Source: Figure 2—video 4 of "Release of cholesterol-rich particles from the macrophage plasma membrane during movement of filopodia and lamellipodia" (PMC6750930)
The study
Cultured mouse macrophages were already known to leave ~30-nm particles on the surface around them. The authors use live-cell imaging, electron microscopy and drugs that act on the cytoskeleton to ask how these particles come off the cell.

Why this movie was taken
It is one of two latrunculin A movies in a set that also has vehicle (DMSO) and blebbistatin movies. Mouse peritoneal macrophages were plated on glass-bottom dishes in medium with 5 μM latrunculin A, a drug that depolymerizes actin. It is a single greyscale panel with the label 'Latrunculin A' and black side borders; two cells are in view in the first and last frames. It looks like transmitted light and no fluorescent marker is mentioned. Images were taken every 5 min, and the legend gives 18 h in total; the file has only about 126 distinct frames, so the time per frame is unsure. No clock or scale bar is seen in the two frames checked. Whether the drug was added before or after the cells attached is not stated for this movie.

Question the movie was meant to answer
How do the shape, edges and position of macrophages behave over time in latrunculin A?

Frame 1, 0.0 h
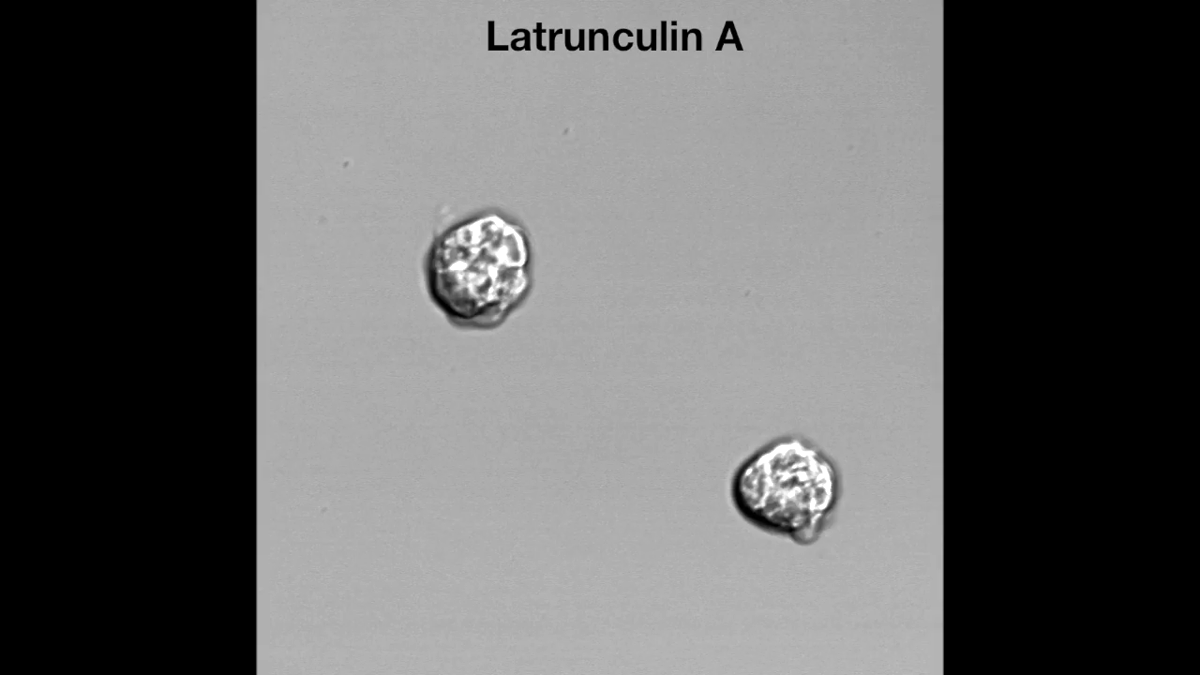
These two mouse peritoneal macrophages are rounded up on the glass, with no broad, thin lamella around either one. Macrophages normally spread and crawl by polymerizing branched actin against the membrane at the leading edge, anchoring that network through integrin-based adhesions such as podosomes, and drawing in the rear with help from myosin II. A thin actin cortex also holds the membrane to the cytoplasm and resists internal pressure. Latrunculin A binds actin monomers and keeps them from polymerizing, so existing filaments are lost as they turn over. The experiment asks whether edge movement and displacement survive without that machinery, and so whether actin-driven movement could help leave particles on the surface; at about 30 nm, the particles themselves cannot be resolved here.

Both cells look compact and thick, their edges strongly refractile and their interiors crowded with granules and vacuole-like compartments. Each has a smooth, pale bulge at its margin, a low one on one cell and a small knob on the other, probably where a weakened cortex lets the membrane balloon out. The rounding fits actin loss, but freshly plated cells that never spread would look the same, and a single frame cannot show whether the bulges are moving.

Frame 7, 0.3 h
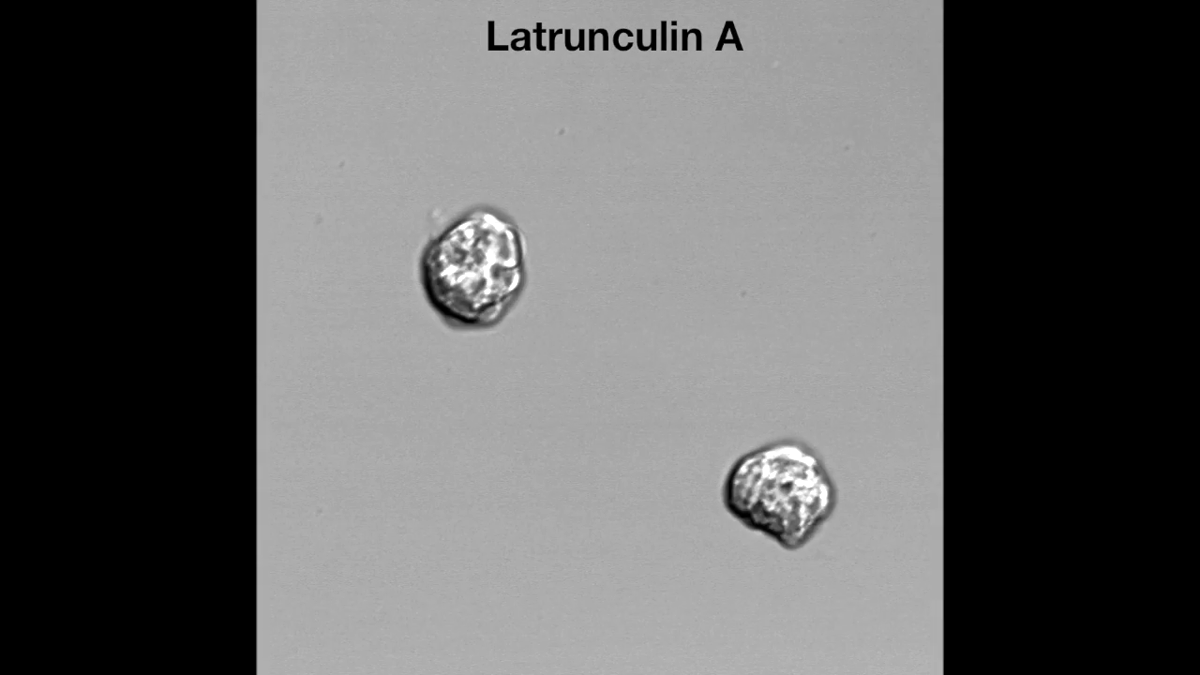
The macrophages keep reshaping their margins without travelling. The debris on the glass shifts with them, so most of their apparent displacement is stage drift. The lower cell changes most: its clear knob broadens and becomes a blunt, granule-filled corner, while a notch opens on the opposite margin and is smoothed away by the end. The upper cell's pale bulge also shrinks as its outline becomes smoother and more oval.

The bulges noted earlier are therefore changeable. Cytoplasm probably flows into places where membrane is poorly held by a thinned, uneven cortex, and residual actin with myosin II may still pull elsewhere. In other cells, single blebs often grow and retract within a minute or two, so these frames may miss whole cycles. A loosely attached cell rocking or rotating could also change the outline. Neither cell extends a lamella, which fits blocked actin polymerization but still cannot exclude cells that have not yet spread.

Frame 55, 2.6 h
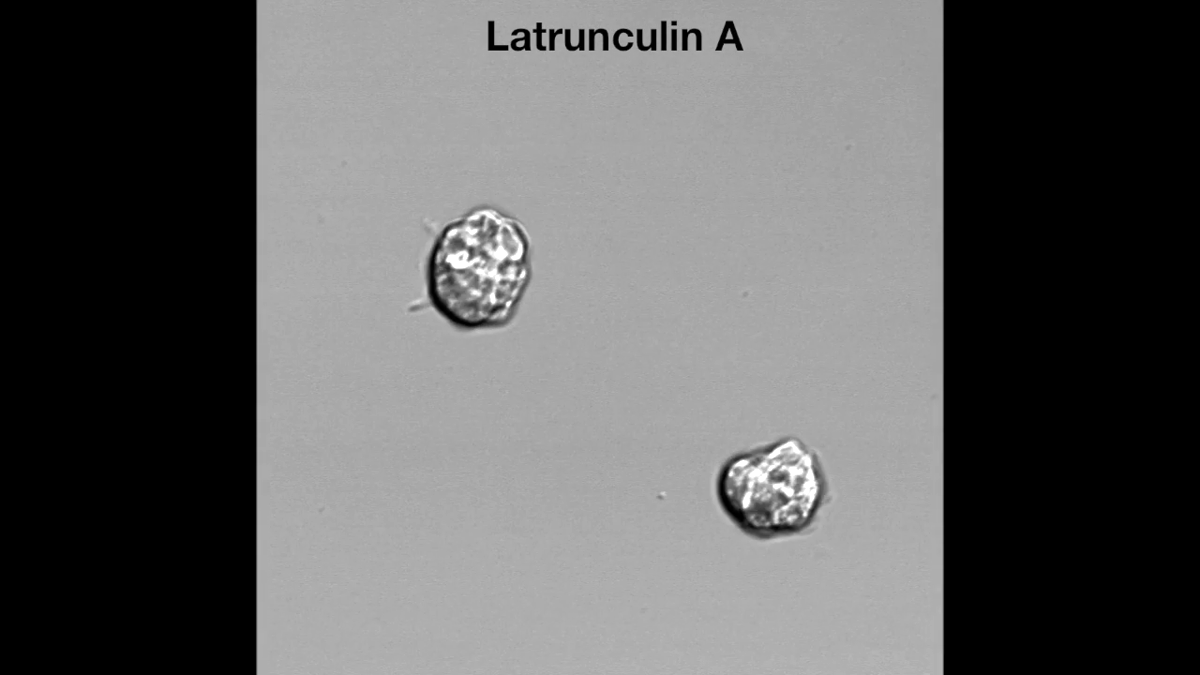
The macrophages keep remodelling their surfaces, still without spreading or crawling. Against steady debris, neither body shifts by much more than a tenth of a cell width, and they do so in opposite directions. The lower cell carries a pale bleb along its underside margin until about 1.7 h, loses it, then raises and loses another at 2.0-2.3 h, while a cleft on the opposite side repeatedly opens and smooths out. The upper cell's smoother outline was temporary: rounded lobes return along one flank, and a low bleb swells on the other at 0.9-1.4 h before drawing back. This fits pressure pushing out poorly supported membrane while residual actomyosin constricts or retrieves other regions, though neither force is measured here.

A short stub appears on and off from 1.7 h beside the place where the upper cell's low bleb stood, and by 2.4 h it has lengthened abruptly into a thin, straight process, near an older faint strand on the same side. Membrane left stuck to the glass as the bleb withdrew could have seeded it, but the process reaches beyond the bleb's edge, so retraction alone does not explain its full length. In detached tumour cells, weakening cortical actin promotes thin microtubule-based processes [PMC4467435]; captured debris is also possible.

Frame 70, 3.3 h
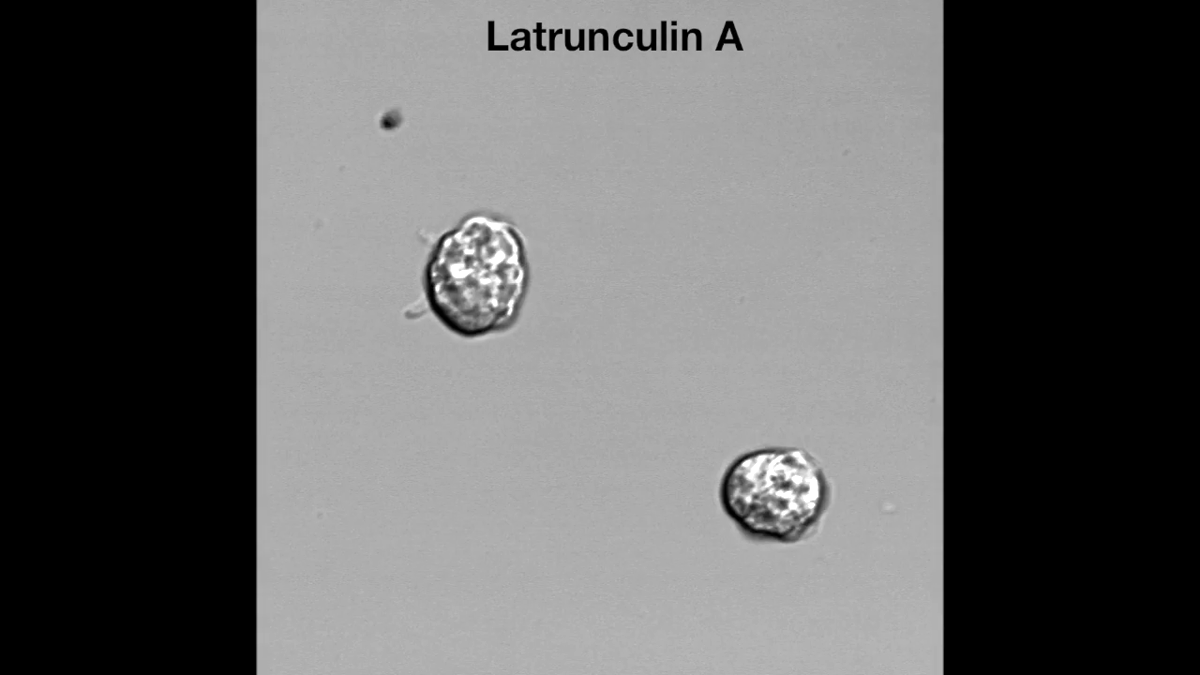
The lower macrophage goes through another cycle of shape change without moving off. Its cleft deepens until the cell is almost heart-shaped at about 2.8 h, then fills in, leaving a smoothly rounded upper margin by 3.2 h. A pale, granule-poor bleb shows on the opposite, lower margin at 3.1-3.2 h and is smaller by 3.3 h. Residual actomyosin probably tightens locally and then relaxes, shifting cytoplasm and pressure toward weakly supported membrane. Because the cleft has recurred near the same side, a lasting uneven patch of cortex seems more likely than random rocking, though rotation is not excluded.

The upper macrophage stays in place relative to the debris and keeps its lobed flank. Its thin process persists, with the tip almost fixed, but by 3.3 h looks thicker and bent. That persistence favours a real attachment to the cell over passing debris, while the bend argues against a simple rigid, straight process; a membrane tether held to the glass remains plausible. The dark body nearby appears in only one frame and is probably floating debris, not something shed.

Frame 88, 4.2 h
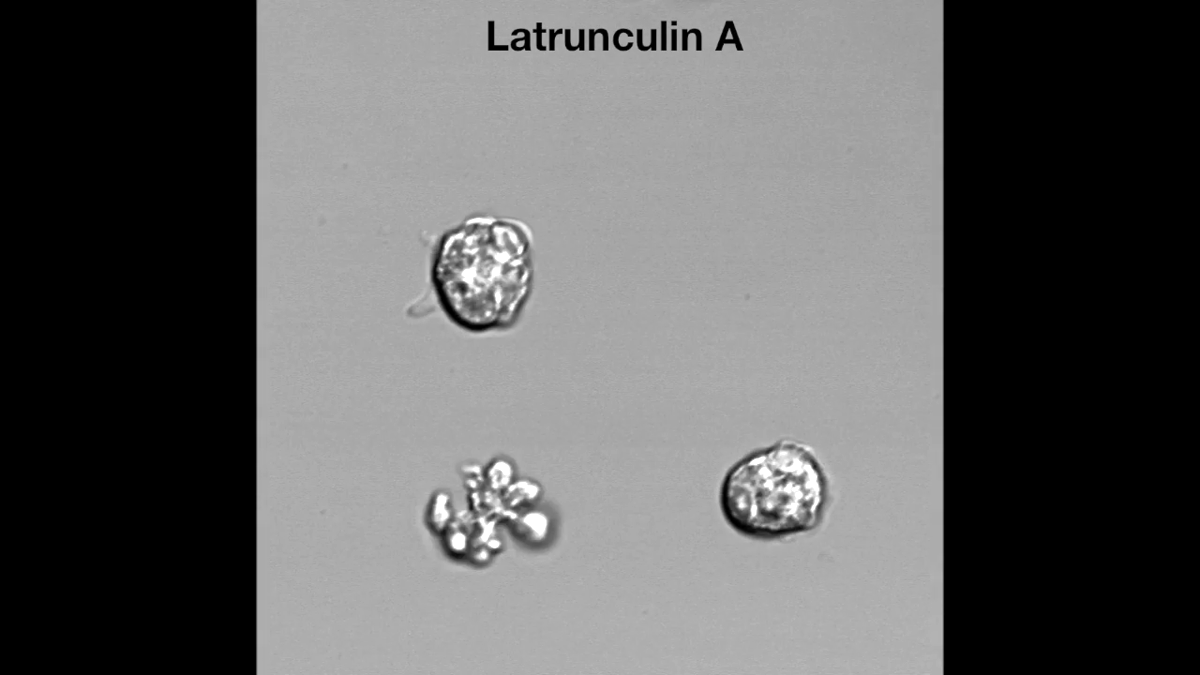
The lower macrophage still constricts and bulges in place, but its blebbing has changed sides. At 3.6-3.7 h, indentations on opposite margins make it look partly pinched, with a pale bulge low on the far flank; by 3.9 h the lower indentation has smoothed. A clear bleb then rises from the upper margin at 4.0 h and is granular by 4.2 h, suggesting that cytoplasm has entered it. Weak cortex therefore probably shifts around the cell, so my fixed-patch idea now looks too simple, though rotation remains possible.

The upper macrophage becomes slightly shorter and rounder, with a pale blister at its upper flank. By 4.0-4.2 h its process shows two edges joined around a rounded tip, so it has become a membrane-bounded finger and is no longer just a thin thread. Its tip shifts little against the debris, so it may be held to the glass.

The lobed cluster at 4.2 h was absent at 4.0 h, and neither macrophage has lost comparable volume. It is probably a detached, heavily blebbed or fragmenting cell that drifted in. Its lobes resemble apoptotic bodies, but its identity and any link to latrunculin are unproven.

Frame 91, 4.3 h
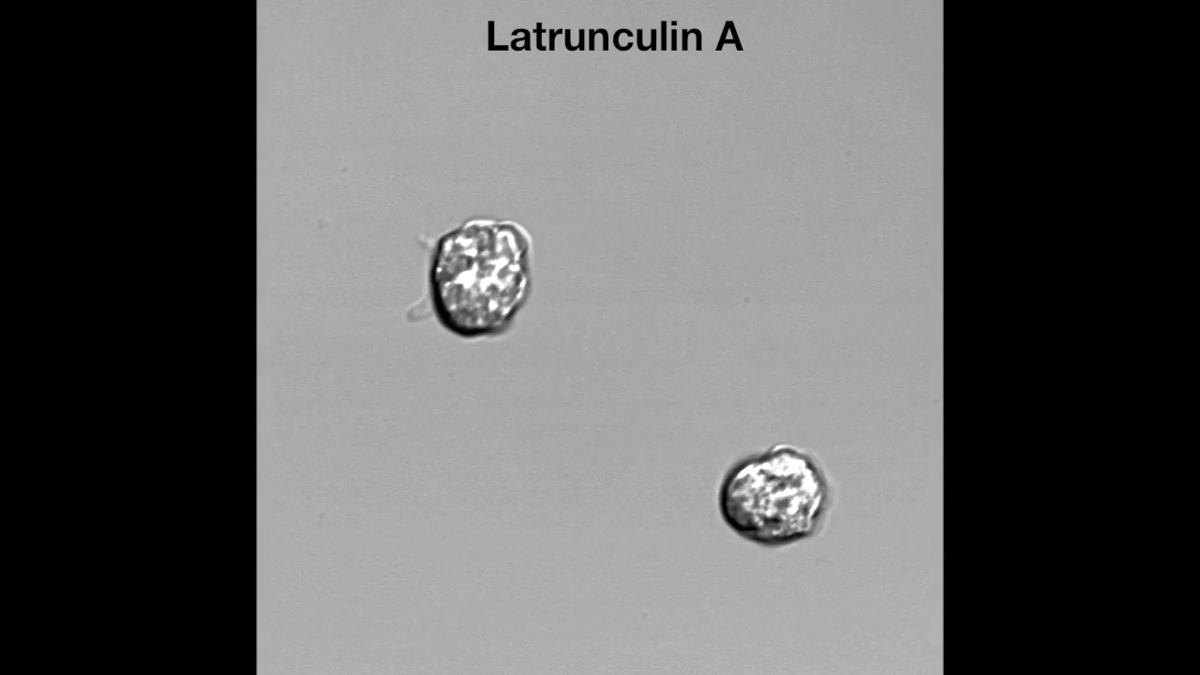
The two macrophages stay held to the glass while the lobed cluster disappears within one frame interval, leaving no visible remnant where it lay. This supports the idea that the cluster was an unattached, blebbed or fragmenting cell carried through by fluid, and neither macrophage gains comparable material, so there is no sign that either engulfed it. The macrophages therefore probably keep some adhesion to the surface despite latrunculin, though a current too weak to move them would also fit.

The lower macrophage's upper bleb shrinks to a small clear cap, and the cell becomes slightly rounder, consistent with partial bleb retrieval by residual cortex. The upper macrophage lengthens a little and keeps its pale blister. Its margin moves slightly toward the process, whose tip stays fixed relative to debris, so less of the process is exposed. That again favours a tip anchored to the glass, and the small body shift is not sustained crawling.

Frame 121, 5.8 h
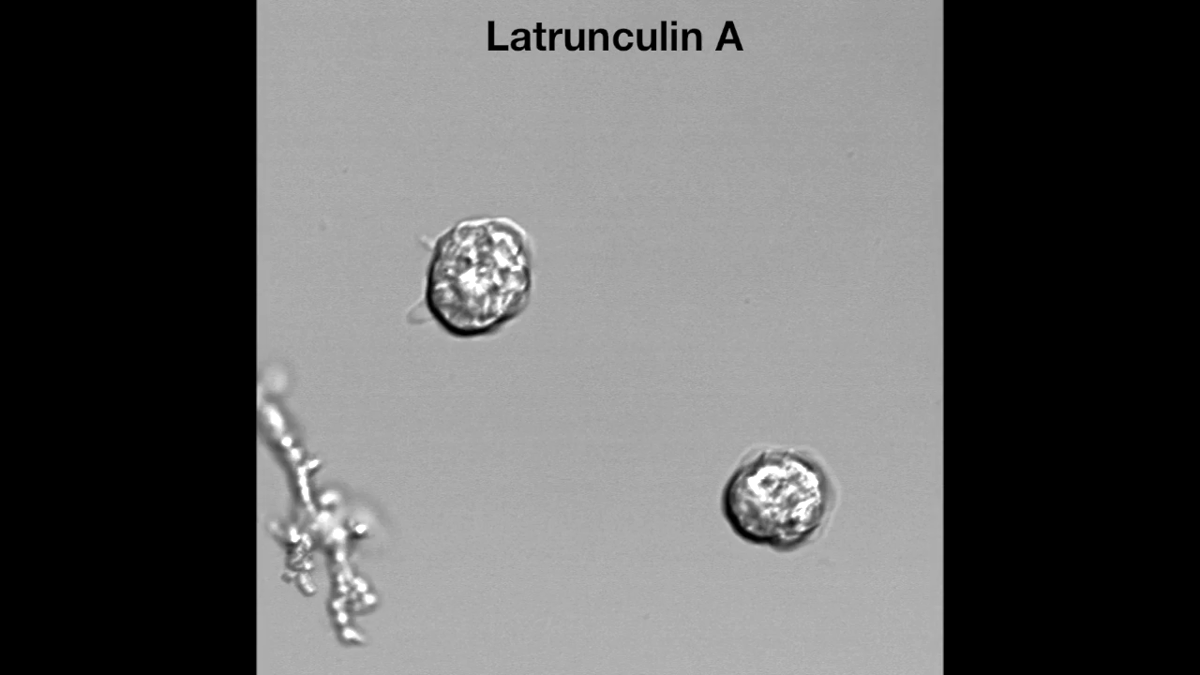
The lower macrophage begins to show a thin, clear fringe outside its granular body, while about six hours in neither cell has crawled relative to the debris. The fringe has been growing on the far flank and by 4.8 h arches over the top as well. At that moment the body is strongly constricted: its upper cleft deepens until it looks nearly two-lobed, with a small bulge below, so the fringe spans the cleft and does not follow it. The body has rounded up by 5.0 h, but the fringe remains on the far flank and by 5.5-5.8 h stands over the top again. Residual actomyosin probably still squeezes parts of the cortex, while membrane stays out where the body has withdrawn, either as shallow blebs or as a thin skirt near the glass.

The upper macrophage's pale flank bleb is broadest at 5.0 h and then shrinks. Its process persists with a nearly fixed tip, again favouring anchorage to the glass.

A clump appears only at 4.8 h, and a branched, beaded strand is new at 5.8 h. Part of the strand is out of focus, so it probably floats above the glass. Neither macrophage has lost matching volume; it could be aggregated debris or a detached, arborized dead cell, so the earlier apoptotic-body comparison should not be extended to it.

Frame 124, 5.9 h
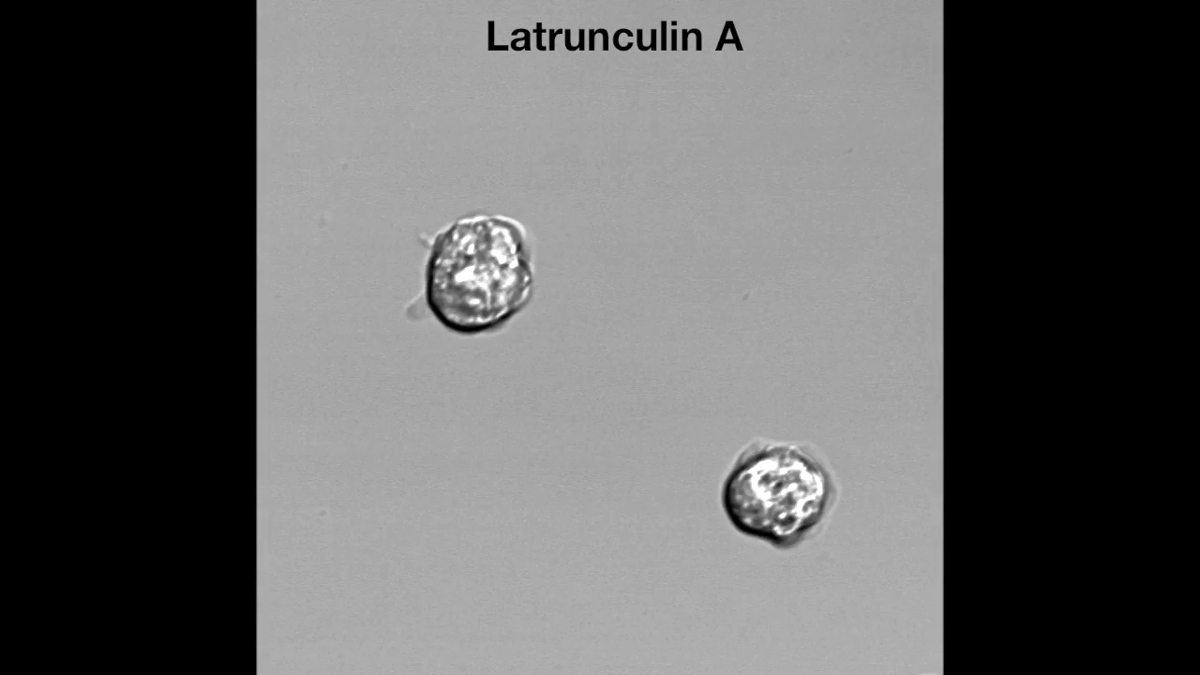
The macrophages hold their places on the glass while continuing to deform locally. Allowing for the small shift shared with the debris, neither cell body has moved. The upper cell's far flank folds into a notch with a rounded, granular lobe below it. The lower cell changes little: its clear fringe still stands over the upper margin and far flank, and the small bulge underneath remains. Residual actomyosin probably pinches some regions as pressure lifts poorly supported membrane in others, although a slight roll of a rounded cell could also change these outlines.

The branched strand is gone within one frame interval and leaves no residue, which supports the idea that it was floating. Neither macrophage has taken up matching material, and its identity remains unknown. Both slender processes on the upper cell keep their tips fixed relative to the debris, so they were not swept away with the strand. This again favours anchorage to the glass, though it does not show what supports them inside.

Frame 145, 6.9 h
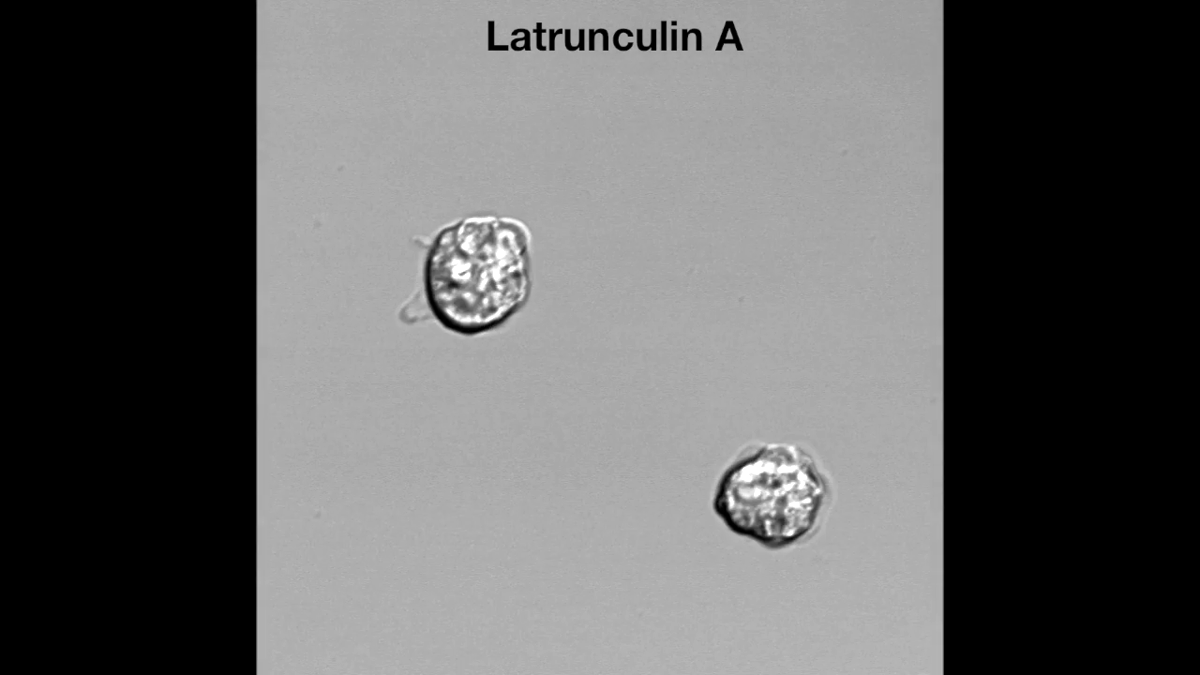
The lower macrophage squeezes and bulges in place through another slow cycle, now lasting most of an hour. Its underside margin folds into a notch at 6.0-6.4 h. As the notch fills in by 6.6 h, the neighbouring flank draws out to a point, becomes a small knob at 6.7 h, and is blunter again by 6.9 h. Residual actomyosin probably pinches one region and drives cytoplasm into a weakly supported neighbour, then partly retrieves it; rolling of the cell could contribute. The knob never flattens into a lamella or pulls the body along, so this is not productive crawling.

The upper macrophage smooths out its far-flank notch. Its lower process keeps two edges joined around a blunt tip and broadens slightly, which supports a membrane-bounded, finger-like extension. Both process tips remain nearly fixed relative to debris, again favouring anchorage to the glass.

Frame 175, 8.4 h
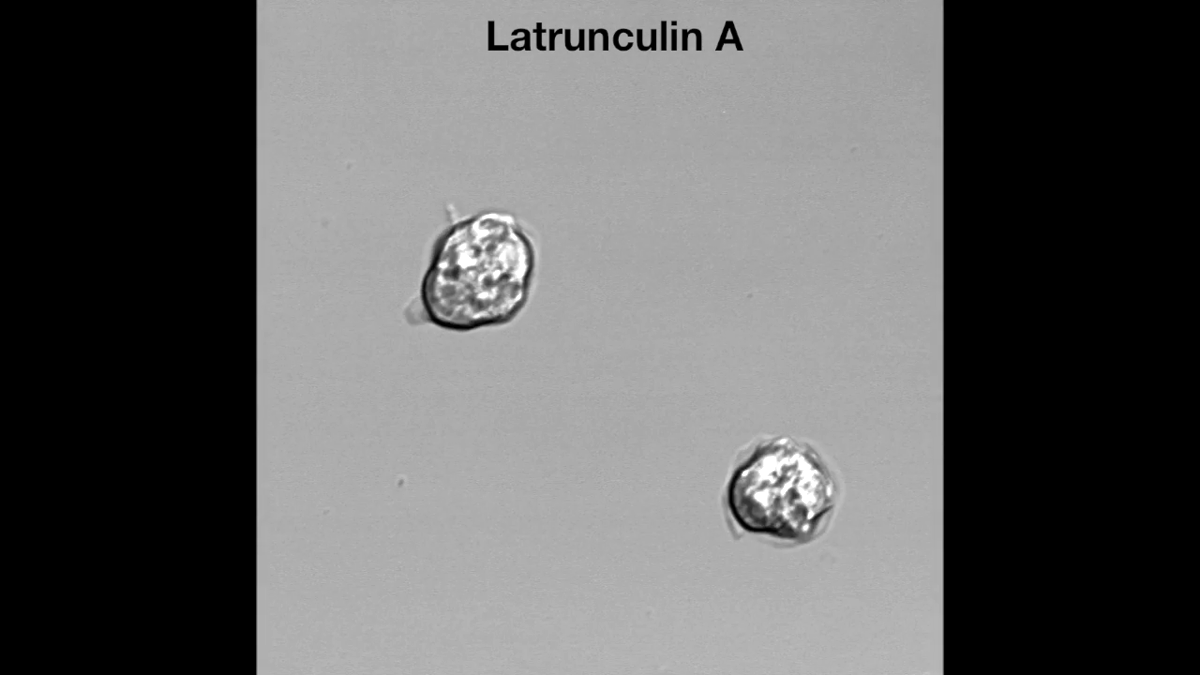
The lower macrophage still deforms without crawling, and its clear, granule-poor fringe spreads around more of the margin. Its pointed flank broadens at 7.0 h and is absorbed by 7.2 h, when a small dark speck lies just outside it; the speck is gone by the next image, and could be a bit of membrane left on the glass or passing debris. An underside cleft then opens and persists, changing shape, until a crease remains beside it at 8.4 h. The fringe, which had stood mainly over the top and far flank, shows on the formerly pointed flank from about 7.6 h, and by 8.2-8.4 h it rings much of the cell. It could be shallow blebs or a thin basal skirt, and it does not carry the body forward, so it is not lamella-driven crawling.

The upper macrophage turns in place. Its pale blister peaks at 7.4-7.6 h and shrinks, then its interior pattern rotates by roughly 20 degrees, its long axis tilts the same way, and its upper process swings toward the top of the cell, with its tip moving relative to debris. That process therefore was not held for good, and it moves further than the body turns, so its base probably also slides along the membrane. The lower process stays nearly fixed, and the cell body shifts slightly toward it, covering part of it.

